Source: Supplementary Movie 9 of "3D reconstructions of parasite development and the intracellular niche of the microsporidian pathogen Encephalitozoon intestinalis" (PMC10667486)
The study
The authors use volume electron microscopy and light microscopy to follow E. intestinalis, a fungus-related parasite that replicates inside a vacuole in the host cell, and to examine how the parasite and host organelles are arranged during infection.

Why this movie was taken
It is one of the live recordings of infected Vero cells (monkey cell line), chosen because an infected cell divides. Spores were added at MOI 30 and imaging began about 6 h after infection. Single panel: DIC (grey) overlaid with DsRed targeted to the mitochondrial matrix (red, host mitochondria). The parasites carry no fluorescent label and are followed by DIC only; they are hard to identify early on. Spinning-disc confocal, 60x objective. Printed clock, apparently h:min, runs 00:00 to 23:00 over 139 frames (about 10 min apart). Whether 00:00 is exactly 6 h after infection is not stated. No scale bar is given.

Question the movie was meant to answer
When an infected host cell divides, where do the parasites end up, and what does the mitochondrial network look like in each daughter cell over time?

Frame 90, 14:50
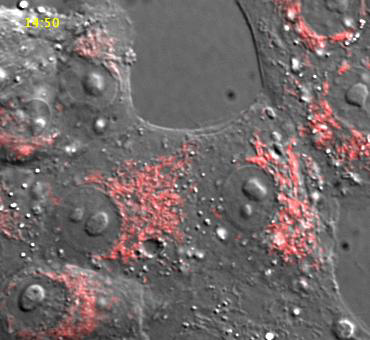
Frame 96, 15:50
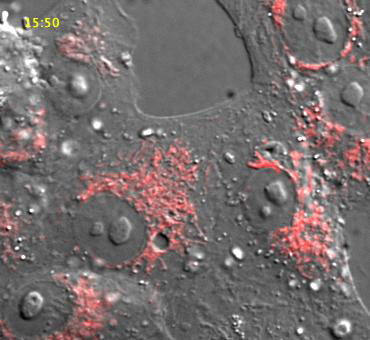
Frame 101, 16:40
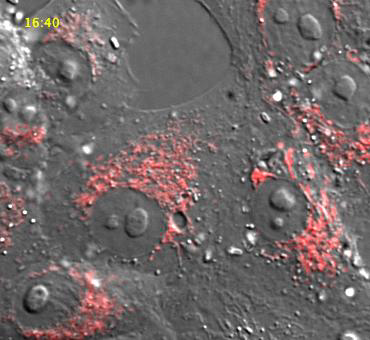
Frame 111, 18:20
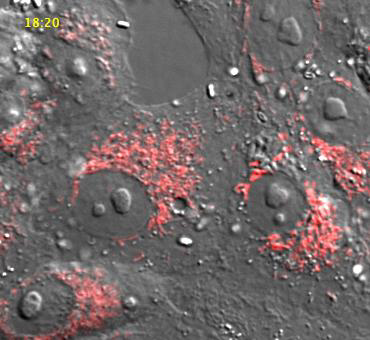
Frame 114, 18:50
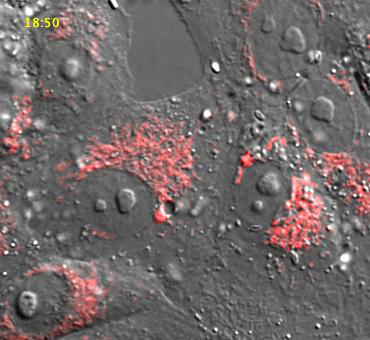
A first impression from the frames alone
One sister becomes visibly infected after division and the other does not. Frames: in the second daughter a hollow appears from about 13:50, holds one rounded body by 15:30, a cluster by 17:00 and a packed dome by 19:50. The first daughter shows no comparable group through 23:00, although both got mitochondria and similar cytoplasmic volume. Inference: an unresolved parasite vacuole went whole to one daughter, or she was infected after division, or the sister's parasites lag or lie out of focus. Whole-vacuole, all-or-none inheritance would leave one daughter free of parasites and is directly relevant to the movie's question.

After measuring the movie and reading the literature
Only one sister cell shows parasites after division
In one filmed division of a monkey cell, one daughter later fills with visible parasites while the other shows none to the end of the film; the authors already report this outcome in 5 of 12 divisions, and the film does not show how or when it arose.

This is one division in one movie, and the outcome is already in the source paper. The tests that would show its cause (a z-stack, a parasite label applied before division, removal of spores) cannot be run here.

What is seen: the central cell divides at about 07:10 and both daughters respread. In the right daughter a small dark pit can be followed back to 12:10, although at its earliest frames it is only one of many dark points. It opens into a hollow by 13:50, holds a rounded body by 15:30, several elongated bodies by 17:00, and a dome of parallel rods from about 19:20-20:00. A second stack appears across the nucleus from about 21:20. The left daughter shows no such group through 23:00.

A texture measure agrees only in part. From frame 96 on, the right daughter scores higher in 44 of 44 frames, against 5 of 13 before. But the two ranges overlap, some of the gap is present earlier once area is normalised, and in Movie 8 the measure does not follow the infection. A simpler measure failed. The visible rods carry the claim.

The first reader missed a round empty vacuole in the left daughter, full-sized at 13:30 and shrinking thereafter. It looks more like a host fluid vacuole than a failed parasite vacuole; neither is tested.

What is not seen: any identifiable parasite in the mother, at cytokinesis, or for about five hours afterwards. Inheritance by one daughter of parasites already present is likeliest (about 68%). The share of infected cells does not rise significantly after 12 hpi in Fig. 1C, which favours early infection. Infection after division stays open (about 15%), because spores touch the daughter and only a media change is reported. A lagging or hidden infection in the sister is also open (about 13%). Chance and active sorting cannot be told apart from one division. Two or three independent units would give one-sided results in 50% or 25% of cases, bracketing the paper's 5 of 12, but the 24 hpi cell of Fig. 5A has many vacuoles, which would make chance a poor explanation if a mother held that many.

The paper reports 5 of 12 divisions with one infected daughter, says segregation may be random, and cites this movie. Its word "segregated" is an inference, since early infection cannot be seen. All-or-none cargo distribution at host division was described earlier for Cryptococcus. Movie 8 contains no division.

Verdict: correct, ordinary and already reported. What is left is a caution about the blind interval.

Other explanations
1. D2 infected after 07:10: about 15%. For: spores remain in the medium and touch D2 (frames 44-75); Methods report only a media change at 6 h. Against: no entry event seen, though 10 min sampling would miss it; Fig. 1C shows no significant rise in infected cells after 12 hpi.
2. D1 infected but lagging, or parasites out of plane or hidden among its dense mitochondria: about 13%. For: one DIC plane; movie ends at 23:00. Against: D1 stays flat and in focus with no group over 9 h after D2's hollow.
3. D2 structure not parasite: about 4%. Against: packed parallel rods multiply and resemble Movie 8 and Fig. 6E. No label, so not zero.
Active sorting is a sub-case of inheritance that one division cannot test; the authors say it cannot be ruled out but would be imperfect.

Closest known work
PMC10667486 (source, opened): same observation, same movie, 5 of 12. Left over: the roughly 5 h blind interval and D1's empty vacuole, both single-case details.
PMC2535564 (opened at passages): Cryptococcus and beads in dividing macrophage-like cells; "Outcome I" is all cargo to one daughter and a clean sister, tested against a stochastic model, with phagosome fusion explaining excess one-sidedness. Same question; differs in pathogen, host and in being a quantitative test.
PMC9321008 (not opened; abstract opening only): Encephalitozoon causes host mitochondrial fragmentation.

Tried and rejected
- Template detector for hollows: 909 hits in the main movie, including fixed dirt and spores; useless for rarity.
- Red-free texture area: failed where parasites are obvious.
- "No overlap" in the first texture sample: withdrawn after all frames were measured.
- Movie 8 as positive control for the texture measure: did not follow the infection.
- Search for a parasite in D2 from 07:10 to 12:00: nothing identifiable.
- Search for a late group in D1, including bright bodies left of its nucleus: isolated blurred refractile bodies, no packed group.
- Literature search on microsporidia and host division: only the source paper on point.

